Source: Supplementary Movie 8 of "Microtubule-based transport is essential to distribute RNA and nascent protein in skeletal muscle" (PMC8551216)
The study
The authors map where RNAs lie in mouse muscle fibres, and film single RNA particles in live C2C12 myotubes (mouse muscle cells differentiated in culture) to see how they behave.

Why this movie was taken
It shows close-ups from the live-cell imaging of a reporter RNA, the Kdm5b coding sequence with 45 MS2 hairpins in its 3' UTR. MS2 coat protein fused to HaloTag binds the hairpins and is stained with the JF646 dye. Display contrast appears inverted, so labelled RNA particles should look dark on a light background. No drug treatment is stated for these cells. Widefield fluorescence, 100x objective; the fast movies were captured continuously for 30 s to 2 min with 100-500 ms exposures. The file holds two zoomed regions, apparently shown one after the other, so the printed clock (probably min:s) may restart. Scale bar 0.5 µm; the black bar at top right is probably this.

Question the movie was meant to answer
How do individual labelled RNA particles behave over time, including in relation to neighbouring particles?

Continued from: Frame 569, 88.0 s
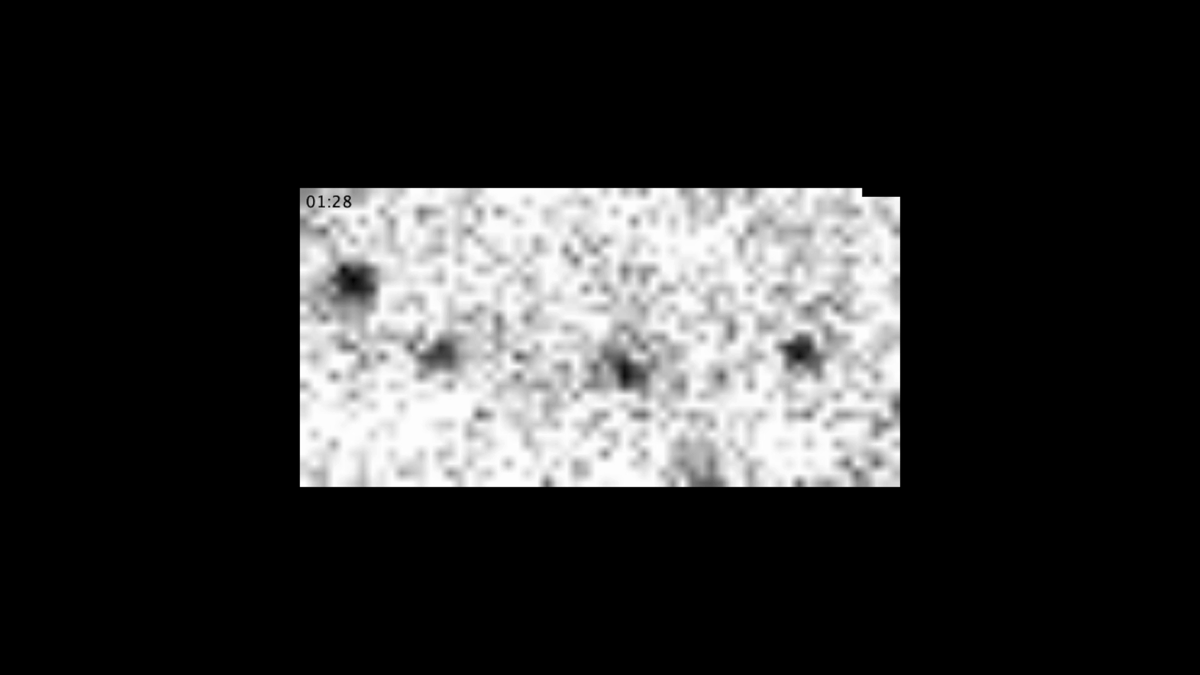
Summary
C2C12 myotubes package the MS2-tagged Kdm5b reporter RNA into RNPs, which coat protein-HaloTag makes visible. In the first patch (file 0-44 s), the units of one intense spot stretched and overlapped for about 5 s on the clock, then parted. One stayed within a few tenths of a micrometre. The other ran nearly 3 µm one way at about 1 µm/s and stopped at 9 s. That far RNP later showed two units that repeatedly overlapped and parted by about 0.4-0.6 µm, flickering but staying put to the end. A dim third RNP wandered as if in hindered diffusion.

In the second patch (file 62-88 s, clock restarted), a traveller emerged beside the inner member of a close pair at 3-4 s, shared one spot with a broad RNP from about 10 to 18 s, left, and parked about 2 µm beyond by 31 s. At 38-42 s another RNP crossed more than 5 µm at roughly 1.4 µm/s and joined the outer RNP; the two stayed as one spot to 88 s. Overall, RNPs mostly jiggle in place, broken by rare fast runs that separate RNPs or bring them together.

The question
The movie answers it well for these two patches. Splitting is clear in the first: one spot became two dimmer RNPs (6 s), one carried off. In the second, the traveller also seems to split from the inner RNP, less certainly, because that RNP did not end dimmer. Meetings had two outcomes. The traveller and broad RNP nearly doubled the local signal, then parted, and the broad RNP returned to its earlier level. The fast RNP and outer RNP became one compact spot with about double the signal at first and at least half as much again for the remaining 44 s, moving as one. Other neighbours behaved independently. Binding is not proved, because objects closer than the optical blur look joined, a single plane is imaged and the merged spots partly saturate the display. Two chosen patches cannot give event frequency.

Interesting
1. Fast one-way runs of about 1 and 1.4 µm/s ended in sudden confinement, as if motors deliver RNPs to places where they are held. In related work, MBNL1 protein granules run at similar mean speeds in neurons, 0.84-1.10 µm/s, and are mostly anchored in C2C12 myoblasts (PMC10256740). Confidence in directed transport is high, in microtubule motors moderate. Labelled microtubules with nocodazole or motor inhibition would test it.

2. One meeting lasted some 9 s and another at least 44 s. RNPs may differ in what they can bind, or the outer site may be a trap that holds any arrival. Confidence in the difference is moderate to high, in the cause low. Two-colour reporters imaged in 3D would test whether merged units stay bound.

3. The far RNP in the first patch held two units within about 0.6 µm for some 30 s. They could share a flexible tether, a polysome or a pocket between organelles. Confidence is moderate. Puromycin would test for polysomes, and two-colour imaging would show whether the units move together.

